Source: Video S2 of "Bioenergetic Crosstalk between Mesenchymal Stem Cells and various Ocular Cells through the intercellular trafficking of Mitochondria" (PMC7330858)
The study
The authors coculture human mesenchymal stem cells (MSCs) with corneal endothelial cells, a photoreceptor line or a retinal pigment epithelium line, and ask whether mitochondria pass between cells, how, and with what effect and fate.

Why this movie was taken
It is live time-lapse imaging of MSCs with human corneal endothelial cells (CECs), to follow MSC mitochondria over time. MSCs express Mito-COX8-GFP, a mitochondrial tag (green; printed label "MSC-GFP"). CECs carry the cytoplasmic dye CellTrace violet (blue-violet; label "CEC-Violet"). The grey background appears to be transmitted light. Single panel, 1024 x 1024 pixels, about 105 frames. The frame interval, total duration, time since plating and scale are not given; no clock or scale bar is seen in the two frames checked. No rotenone treatment is mentioned for this movie. The authors added arrows and text marking some green spots; these are their interpretation.

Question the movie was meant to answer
How do the GFP-labelled MSC mitochondria behave over time, and where are they relative to the CECs?

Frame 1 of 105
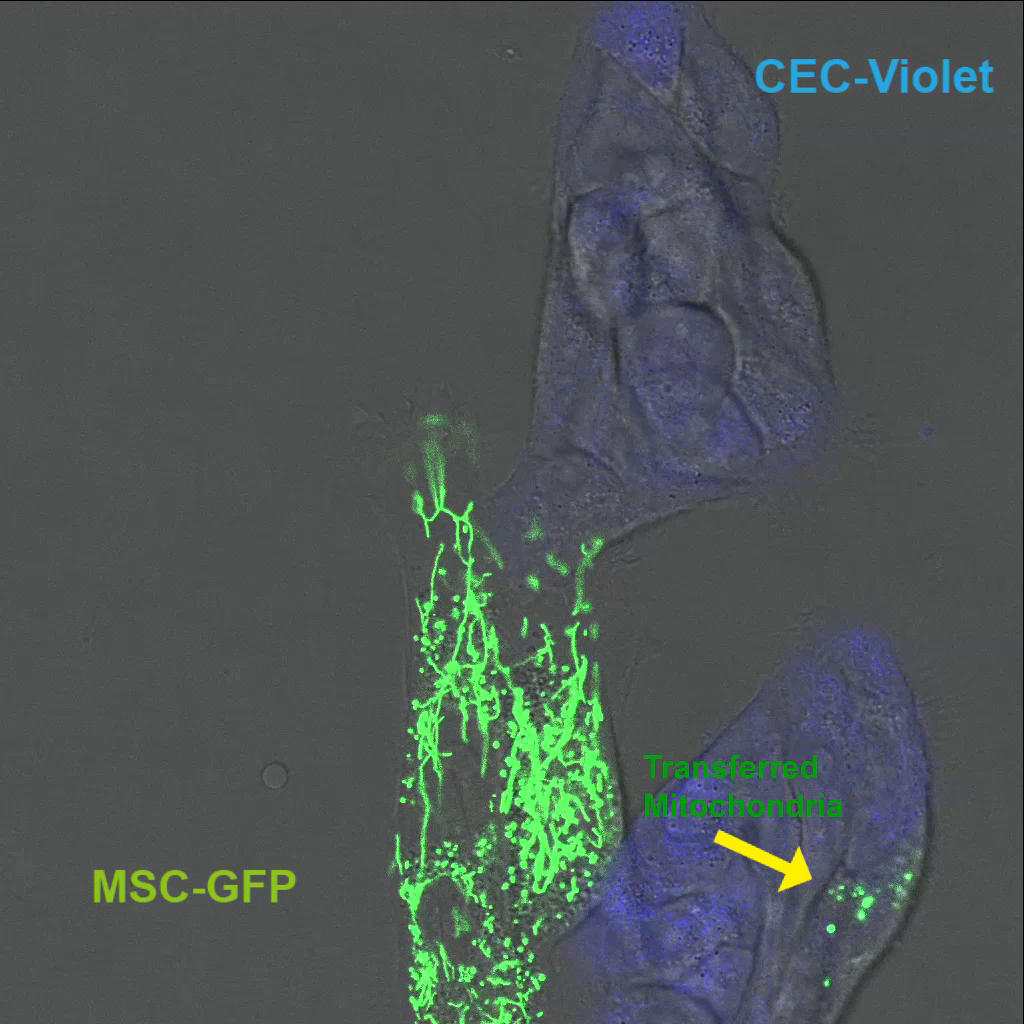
Two cell types share this culture. The mesenchymal stem cells (MSCs) carry GFP targeted to the mitochondrial matrix by the COX8 presequence, while the corneal endothelial cells (CECs) hold CellTrace violet in their cytoplasm and their own mitochondria are unlabelled. In the cornea, CECs depend on abundant mitochondria to power the ion transport that keeps the stroma clear, so donated mitochondria could matter to them. The experiment asks how MSC mitochondria behave and whether they end up in CECs; in other systems they can travel through tunnelling nanotubes or vesicles.

The MSC territory, possibly more than one cell, touches both CEC islands. Its mitochondria form long, branched tubules along the cell's axis, probably following microtubules, mixed with many small round ones, as expected where fusion and fission coexist. Some blurred mitochondria reach the foot of the upper island, where the MSC may simply lie over or under a CEC.

In the lower island, a small cluster of GFP puncta lies within a CEC's outline, separated from the MSC by other CECs. The authors call these transferred mitochondria. If so, transfer preceded this frame and its route is unseen. The puncta are rounded and not networked, so they could be fragmented mitochondria, material inside endolysosomes, or debris on the cell surface.

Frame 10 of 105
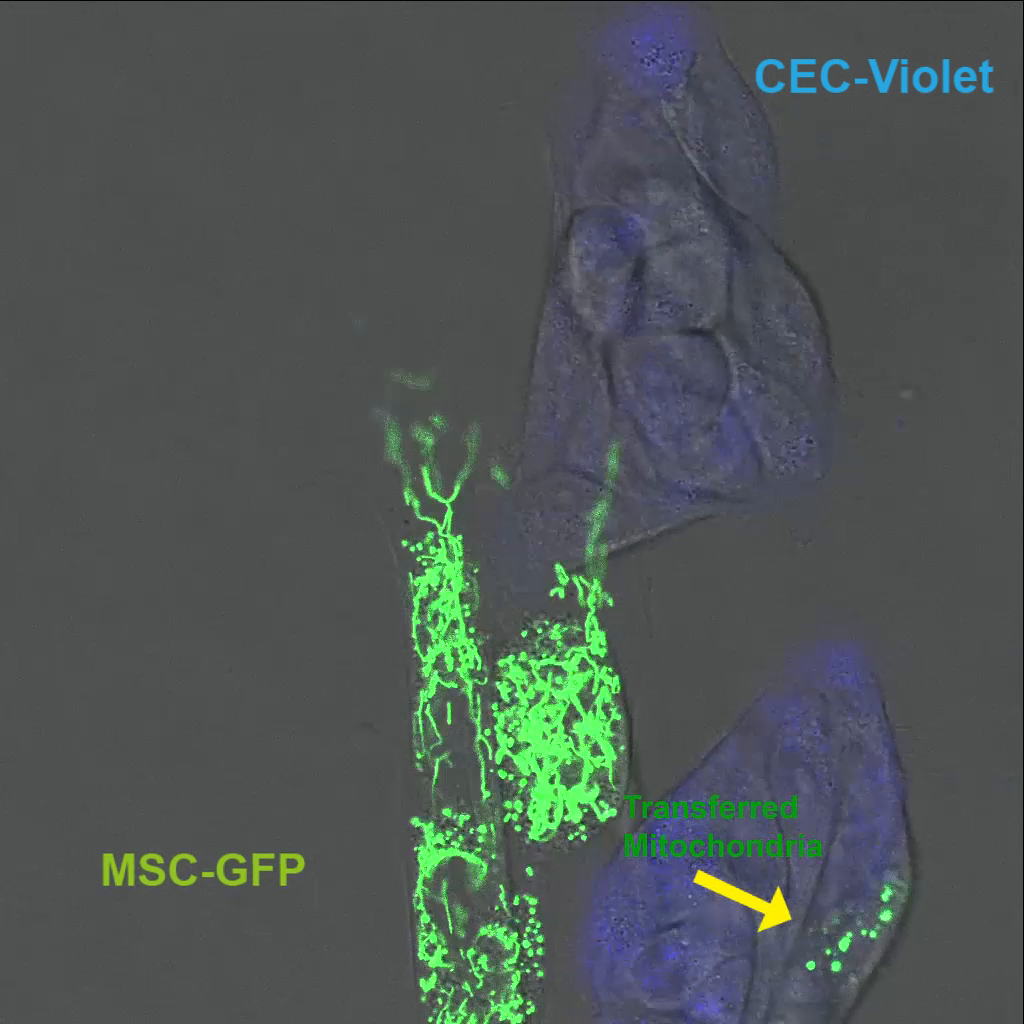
The MSC mitochondria reorganise within their own cells, and no passage into a CEC is visible. In the MSC beside the lower island, long axial tubules gradually draw together into a compact, tangled network, while a mitochondria-poor gap opens between it and the neighbouring strand. Two separate MSCs now seem more likely than one. Microtubule motors probably gather the mitochondria as this cell shortens or begins to round up; retraction or early mitosis would both fit, and nothing yet separates them.

At the upper end, this MSC keeps a thin process holding a long tubule that now reaches across the foot of the upper CEC island. It is out of focus, so it probably lies at a different height from the CEC's imaged plane; overlap alone does not show entry.

In the lower island, the GFP puncta spread from a cluster into a row near the CEC's outer margin. They stay within its outline, which favours internal cargo over loose debris, yet they remain round and unfused into a network.

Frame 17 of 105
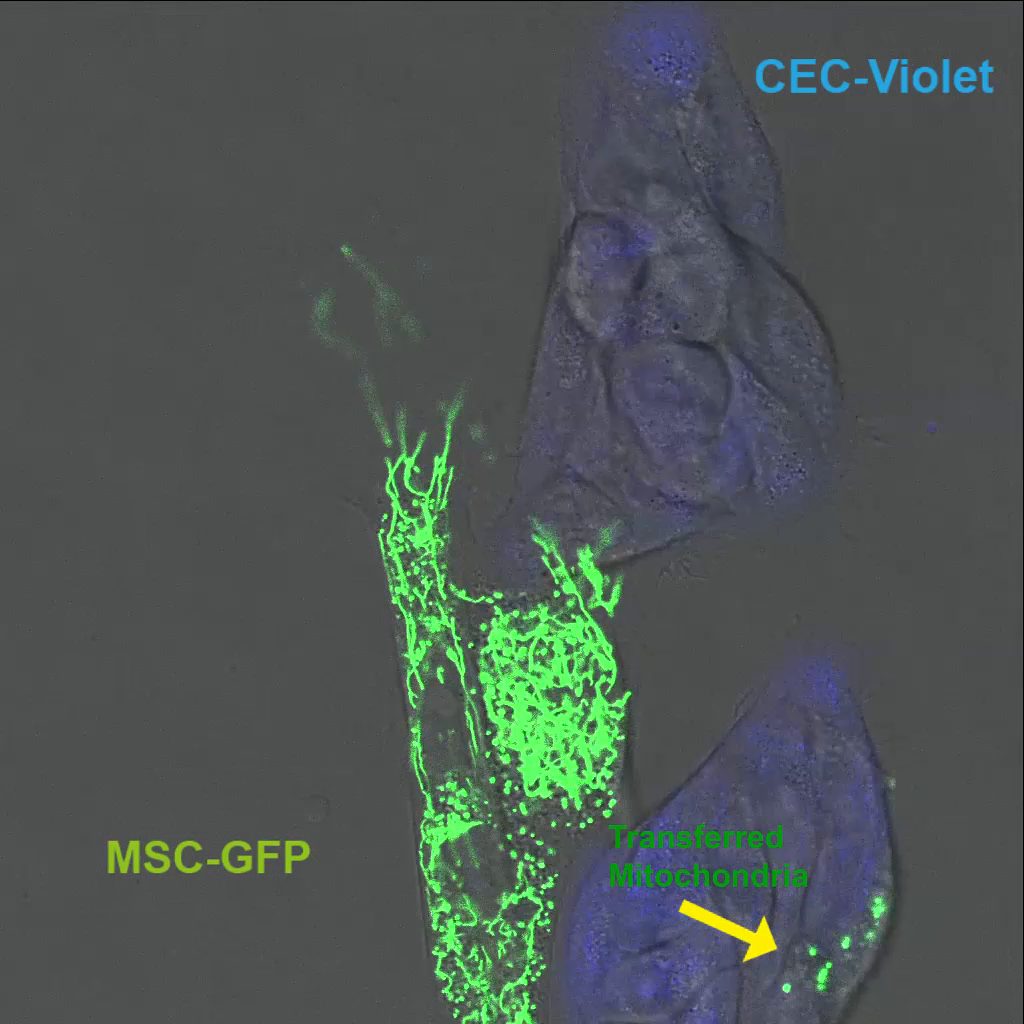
The MSCs redistribute their mitochondria in opposite directions, and again none visibly enters a CEC. The elongated MSC sends tubules farther out from its upper end, where they appear blurred, probably because this part of the cell lies at another height. The compact MSC instead draws back the long tubule lying across the foot of the upper island, leaving short, splayed tubules there. This reversible reach fits motor-driven movement in an overlapping process better than delivery into the CEC. Its network stays tubular and does not round up or fragment further, which weakens the early-mitosis reading.

Late in the interval, a thin tubule from the elongated MSC bends across the gap toward the compact one. The two may touch or overlap there, or share cytoplasm, so their separateness is less certain. Tubules also clear from an oval zone in the elongated cell, probably its nucleus.

In the lower island, the puncta rearrange within the same CEC, still round and unnetworked.

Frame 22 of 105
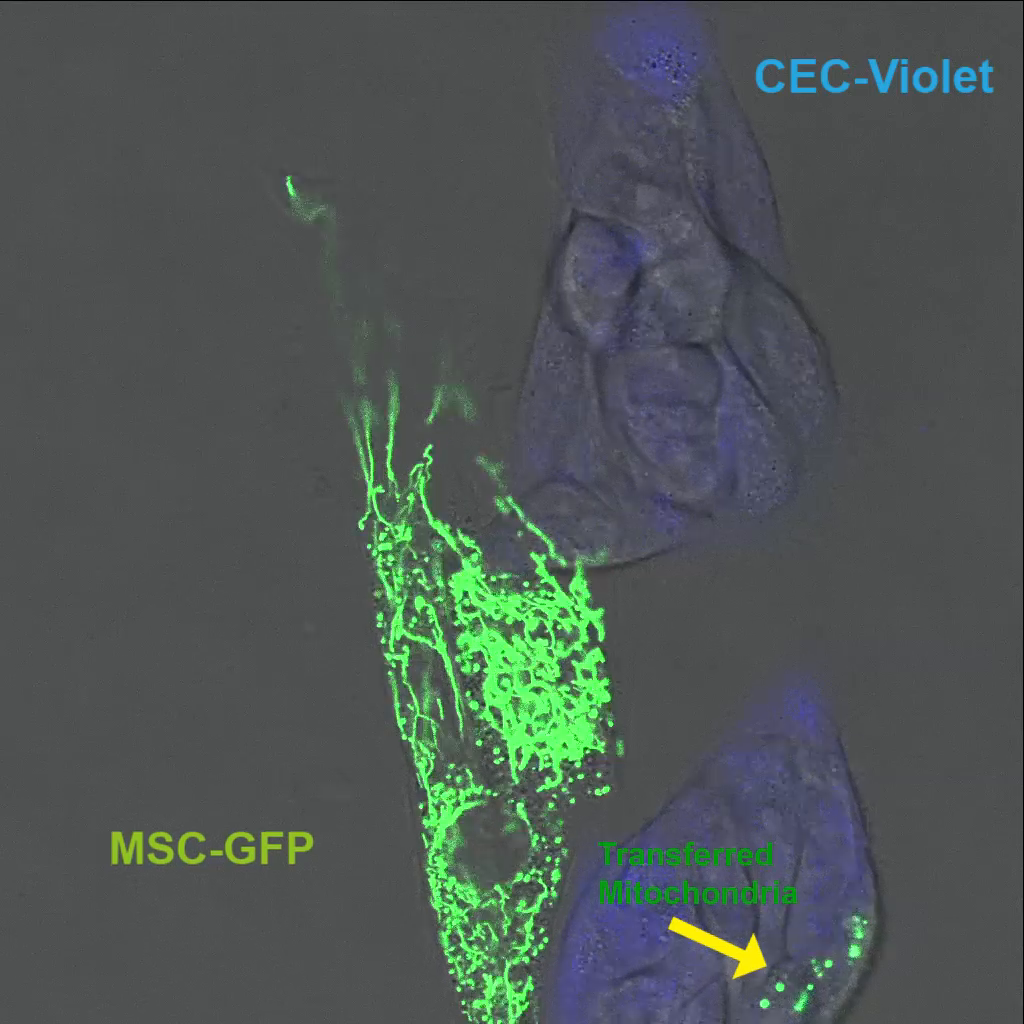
The elongated MSC keeps advancing its upper end, probably as a protrusion, and its mitochondria follow. The blurred, splayed tubules there narrow to mostly one faint strand with a bright tip, consistent with transport along microtubules into a thin process. This process extends over cell-free substrate beside the upper CEC island, so it is not delivering mitochondria to a CEC here.

The compact MSC again sends a tubule across the foot of the upper island. Reach, withdrawal and renewed reach suggest probing by an overlapping process, and no fragment is left behind. Its network also spreads toward the elongated MSC, where a tubule now runs between them; contact or shared cytoplasm remains possible.

Mitochondria now ring a rounder clear zone lower in the elongated MSC territory, a better nucleus candidate than the oval zone above, which thin tubules now cross.

In the lower island, the puncta move with their CEC as it shifts, supporting retention in or on that cell, but they still do not form a network.

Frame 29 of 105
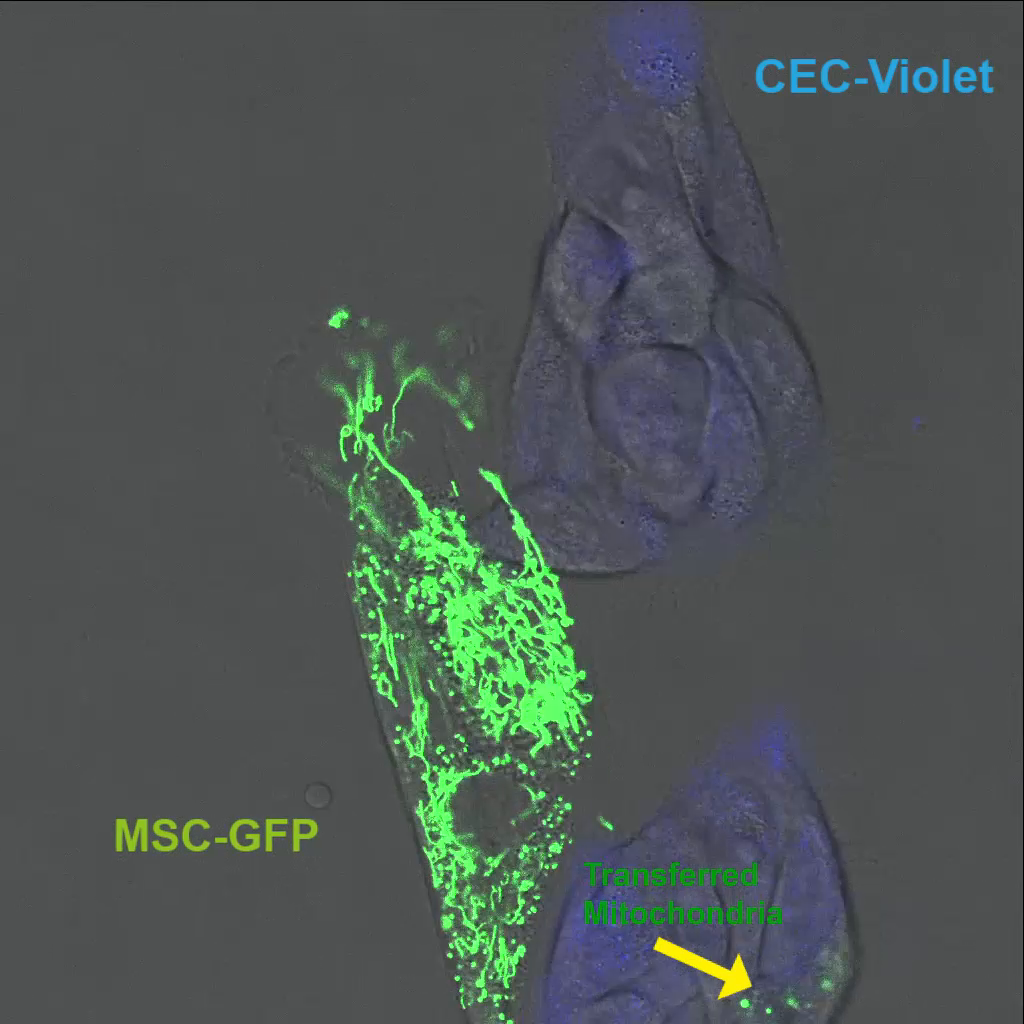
The elongated MSC now withdraws its leading process. The tubule tip that had travelled far ahead starts back slowly, then drops most of the way in a single frame early in the interval and afterwards holds its place, while its mitochondria coil and splay inside a broad, rounded front. The forward advance was therefore temporary. A sudden drop followed by a halt fits release of the process's adhesions and elastic or actomyosin recoil, which would carry the mitochondria back; microtubule motors may have contributed.

Tubules in the compact network align more along the cell's axis. The tubule overlapping the foot of the upper CEC island sharpens but stays joined to the network, so it is not visibly donated. With no clear boundary between the compact network and the cytoplasm around the nucleus, a single MSC is again possible.

Late in the interval, a short GFP-positive fragment appears beyond the main MSC body, beside the near edge of the lower CEC island. It may ride in an unseen thin process or be released material; neither a bridge nor entry is visible.

The earlier CEC puncta become fainter and hazier, probably because they leave focus, so this does not show degradation.

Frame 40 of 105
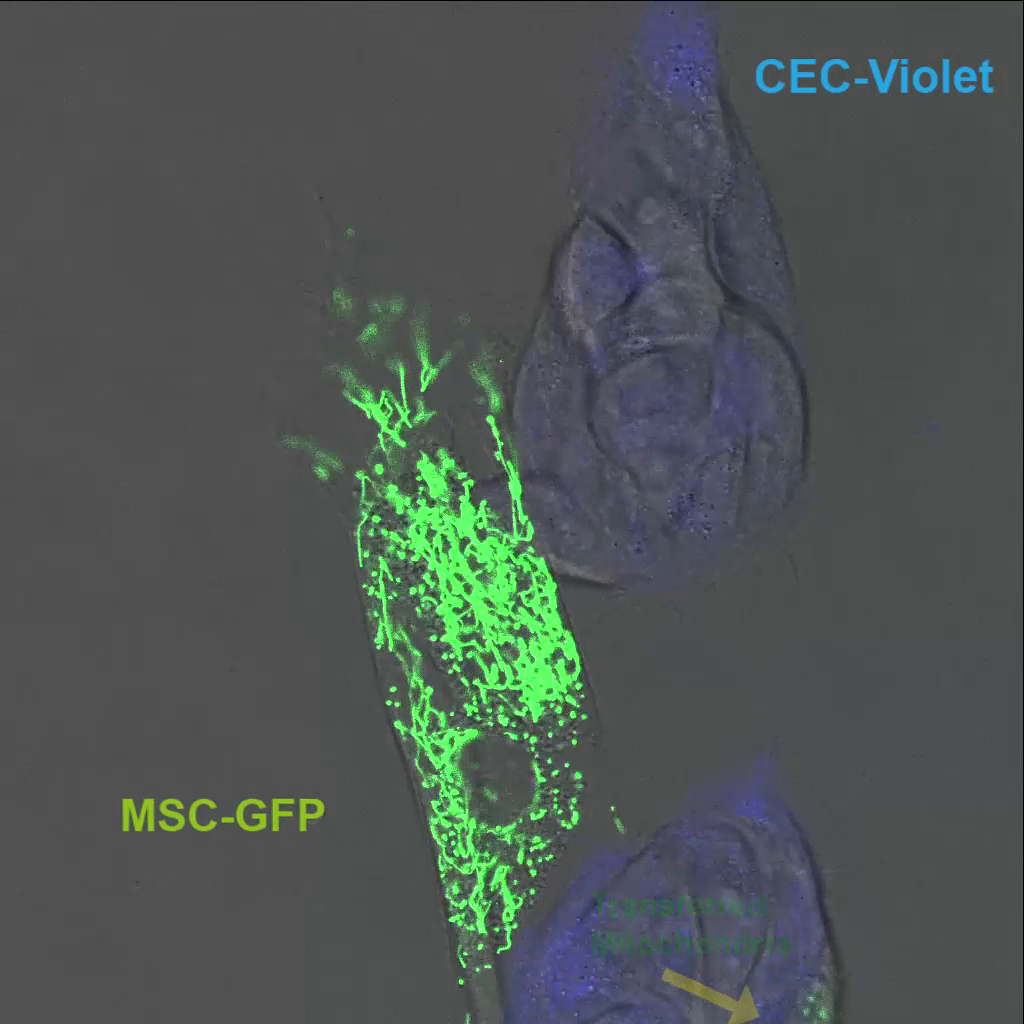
The MSC body now migrates toward its upper end, and one continuous outline encloses the compact network and the only clear nucleus. This makes a single cell possible, but two overlapping cells would share such an outline and the dense network could hide a second nucleus, so the number of cells stays open. The nucleus and dense network shift forward while the rear tapers and empties of mitochondria, and the CEC islands do not move with them; the lower island slides the other way. Rear actomyosin contraction probably drives this. At the front, blurred tubules fan out again and a few puncta run ahead, late in the interval, near a faint thin process, so the earlier withdrawal was temporary.

The tubule at the foot of the upper CEC island slides forward along that border with the MSC, so it is probably still MSC cargo. The fragment near the lower island persists between the cells without visibly entering.

The puncta in the lower CEC become distinct again near its outer margin, supporting focus loss rather than degradation. They shift toward the field edge with their island and remain unnetworked; no new transfer is visible.

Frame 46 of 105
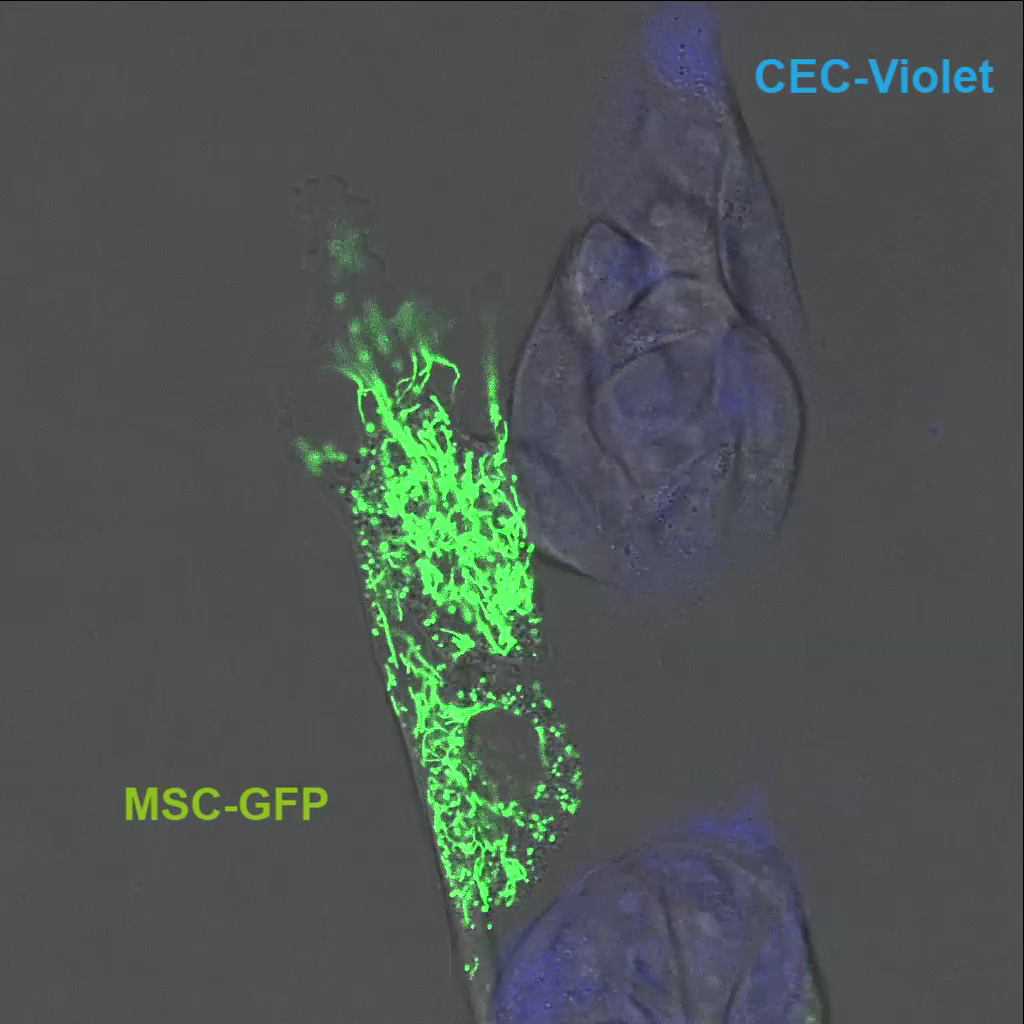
The MSC body keeps migrating toward its upper end, now detaching part of its flank. The cell edge facing the lower CEC island draws inward, most abruptly around mid-interval, leaving the nuclear region as a rounded bulge. Released adhesions and actomyosin contraction probably cause this. The dense mitochondrial network compacts and moves forward faster than the nucleus, opening a zone of granular, mitochondria-poor cytoplasm between them. One cell stretching would produce this, and so would two overlapping cells beginning to slide apart. At the front, the MSC extends an irregular, scalloped process, probably a ruffling or blebbing protrusion, and blurred mitochondria follow into it over cell-free substrate.

The tubule beside the upper CEC island moves forward and pulls off its foot with the MSC, leaving no visible fragment, so this overlap gives no sign of donation. The fragment near the lower island shifts away from the CEC edge and is gone just before the flank jumps inward; it may have been drawn back, but focus loss is possible, and no entry is seen.

The lower island slides farther out of the field, taking nearly all the earlier CEC puncta with it, so their loss from view says nothing about their fate.

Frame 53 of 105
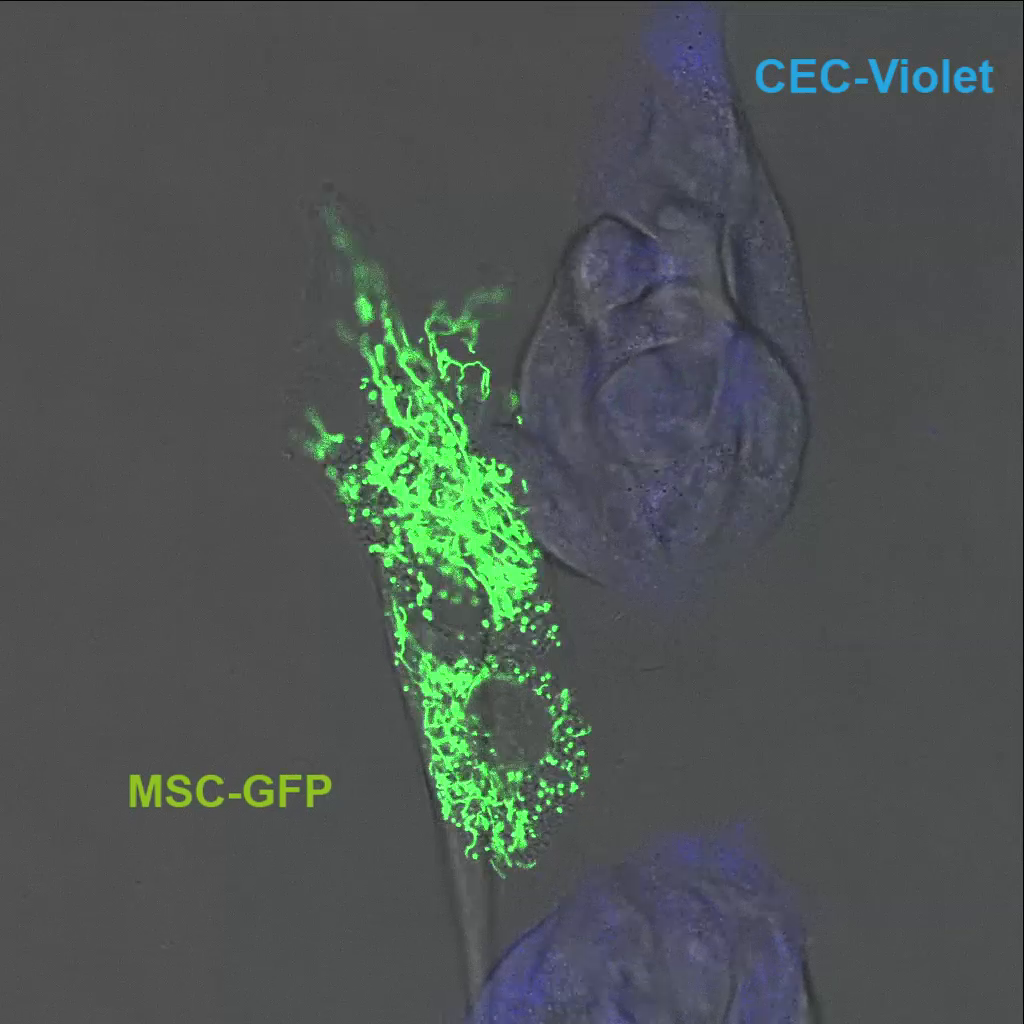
The MSC body keeps moving forward while its rear stays anchored. The nucleus advances, and the mitochondria behind it draw up steadily, leaving the tail beside the lower CEC island a thin stalk without visible GFP. Actomyosin contraction probably empties this tail faster than its adhesions release. At the front, the scalloped edge narrows instead of advancing, and tubules gather into a tapered strand entering it, probably along aligned microtubules.

Between the dense network and the nucleus, the mitochondria-poor zone gains a smooth oval area. This may be a second nucleus, belonging to a binucleate cell or to a second, overlapping MSC, but a vacuole or organelle-free cytoplasm would also fit.

Beside the upper CEC island, the border tubule comes apart in the focal plane: a gap opens between it and the network near mid-interval, and what remains shortens to one or two small beads at the CEC's edge. Fission would produce this, but retraction or focus loss could also explain it. In the last two frames CellTrace begins to tint the wedge between the CEC and the MSC, which suggests the CEC is starting to spread a thin margin toward it. The beads do not visibly enter the CEC, and the lower island shows no new GFP.

